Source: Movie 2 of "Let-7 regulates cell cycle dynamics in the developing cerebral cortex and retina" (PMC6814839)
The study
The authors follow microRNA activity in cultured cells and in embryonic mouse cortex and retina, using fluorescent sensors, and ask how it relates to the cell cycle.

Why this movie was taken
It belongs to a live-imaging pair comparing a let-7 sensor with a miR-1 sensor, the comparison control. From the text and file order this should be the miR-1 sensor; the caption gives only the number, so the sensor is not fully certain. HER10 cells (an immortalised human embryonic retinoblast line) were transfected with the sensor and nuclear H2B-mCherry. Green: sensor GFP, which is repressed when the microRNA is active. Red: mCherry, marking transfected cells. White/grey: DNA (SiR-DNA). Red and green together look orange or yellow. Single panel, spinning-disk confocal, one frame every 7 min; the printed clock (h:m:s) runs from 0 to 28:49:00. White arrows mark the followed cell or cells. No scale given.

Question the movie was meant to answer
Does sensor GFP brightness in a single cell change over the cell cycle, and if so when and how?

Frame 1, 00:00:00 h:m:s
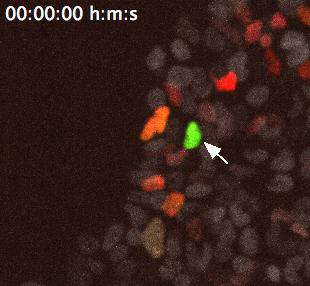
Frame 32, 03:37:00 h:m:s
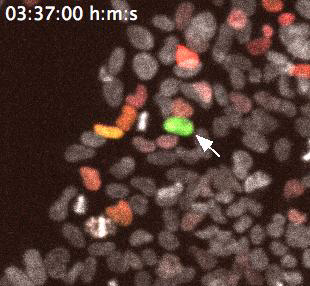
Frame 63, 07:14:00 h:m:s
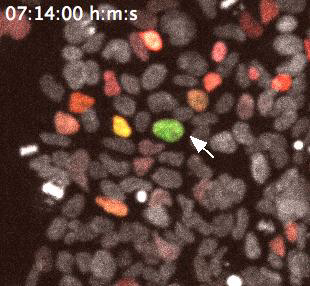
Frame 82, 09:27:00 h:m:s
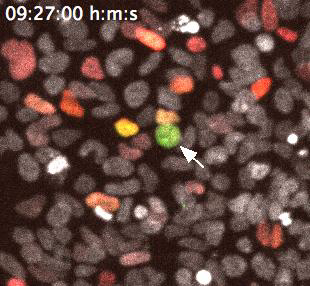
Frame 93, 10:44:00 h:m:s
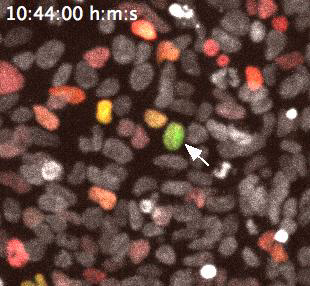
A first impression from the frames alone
Several undivided cells drift one way, from mCherry-dominant to strongly GFP-rich, over about 20 hours. Frames: one strongly mCherry-dominant cell above the followed cell at 00:00 appears continuous with a GFP-rich cell near the top by about 20:30. A second, clearly mCherry-dominant at 08:59, becomes the most GFP-rich cell of the upper region by about 19:00. The touching neighbour and an edge cell also gain GFP relative to mCherry. No division is seen in these tracks. The slow, multi-hour rise resembles the recovery that one sister starts at 21:00. Inference: sensor output may report time since division or cell-cycle exit. A slow release from microRNA repression or a late ramp of transient expression would also fit. The two upper cells meet near 11:26-12:15, but both end GFP-rich, so a swap would not remove the pattern.

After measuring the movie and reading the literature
Some undivided cells slowly gain sensor green
Five tracked cells gained the green reporter over about 8 to 20 hours without a visible division, but five other undivided red cells stayed nearly flat, so this looks more like uneven start-up of newly transfected genes than a clock of time since division.

The decisive tests are missing: a GFP without microRNA sites, unclipped data, and a known birth time for each cell. The movie can show what happens to the reporters, not why.

The cells carry two transiently delivered reporters: nuclear mCherry and a GFP that a microRNA can silence. The first reader saw undivided cells turn from red to yellow-green and proposed a readout of time since division.

The GFP gain is real in five of ten tracked cells: the four named ones and one more. After removing the grey DNA signal, GFP rose from 2 to about 160 in B, 4 to 114 in C, 57 to 184 in D, 13 to about 100-110 in A, and 6 to 52 in E1. No mitosis is visible where they could be followed. A skims the frame edge, so its later identity is weaker.

Three parts of the claim do not hold. First, red is not exchanged for green: mCherry also rises from low in three of the five (B, C, E1), ahead of GFP in two, but together with it in C. A's apparent red loss is display clipping. Second, the drift is not shown to be one-way, since C falls after about 20 h and D probably does. Third, being undivided is not enough. Five other red cells, followed about 11 to 28 h without dividing, barely changed GFP; one doubled from 7 to 14 but stayed dim. These ten cells were chosen by eye, so the half-and-half split is no population estimate.

The likeliest cause is ordinary: each lipofected cell starts the two plasmids at its own time and level. Nearest is PMC8776997, where lipofected reporters appear asynchronously after mitosis; PMC12297979 shows that co-delivered plasmids need not be expressed together. Two facts count against it: A and D were already red at the start, and A's GFP climbed for about 20 h. Relaxing microRNA repression therefore remains possible. Against a cell-cycle reading, the paper's flow data show similar miR-1-sensor GFP fractions in all phases (Fig 5), and a 34.4 h cycle makes 28 h without division uninformative about exit.

The paper partly shows the rise: in Fig 6C two of three control-sensor cells climb before dividing, though the text says steady. In Movie 1 no undivided gainer was found. What remains is a caution: slow GFP rises with transient sensors need a site-free control before being read as falling microRNA activity.

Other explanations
1. Slow relaxation of microRNA or other 3'UTR repression (about 17%). For: GFP rises after mCherry is already high in A and D; Movie 1 daughters recover; sensor identity of Movie 2 is not fully certain. Against: the text and file order assign miR-1s, whose activity is described as very low; mCherry, presumably without sites, rises too in 3 of 5. Not excluded.
2. Time since division or cell-cycle exit (about 8%). Against: 5 non-gainers stay undivided about 11-28 h; Fig 5 finds the miR-1s GFP+ fraction similar in G1, S and G2/M; the calculated cycle is 34.4 h, so no division in 28 h is not exit. Birth times are unseen for gainers and non-gainers, so neither group strictly refutes it.
3. Display or focus only (about 5%). Explains A's mCherry loss and B's extreme colour, but unsaturated G/R still rises.
4. Identity error (about 5% overall, mostly A at the frame edge). B, C and D strips look continuous.

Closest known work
Nearest opened: PMC8776997. Lipofected plasmid RFP appears only after mitosis, at median 150 min, in some cells after 500 min (594 of 662 cells expressed). Same: cells start expressing lipofected reporters at different times. Differs: one reporter, aligned to mitosis; here birth is unseen and a second reporter rises slowly.
PMC5626736 (opened): two-reporter miRNA sensor whose baseline ratio drifted slightly upward with time, attributed to unequal half-lives. Differs: neurons, single plasmid, small drift.
PMC12297979 (opened): co-lipofected plasmids give cells expressing one, the other or both; one time point.
PMC3219669 (listing only): co-transfected ratios vary between cells.
PMC6814839 (source, opened): Fig 6C as above.
Left as new: only five individual traces in which GFP rises without a visible division, in a control-sensor movie.

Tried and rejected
First automatic tracker merged A with B and let D jump; replaced by hand-anchored tracks. Anchored A failed after about f125; replaced by a separate mask. On recheck, strips showed K3 overlaps D early and swaps later, K6 probably swaps after f97, and K8/K9 are mixed or too dim; K3, K8, K9, K5 and E2 are dropped from all counts and K6 is shortened. Whole-nucleus ratios rejected because red is clipped. A field-wide ramp was looked for and is absent in the median. Three searches on single-cell expression kinetics gave nothing closer.

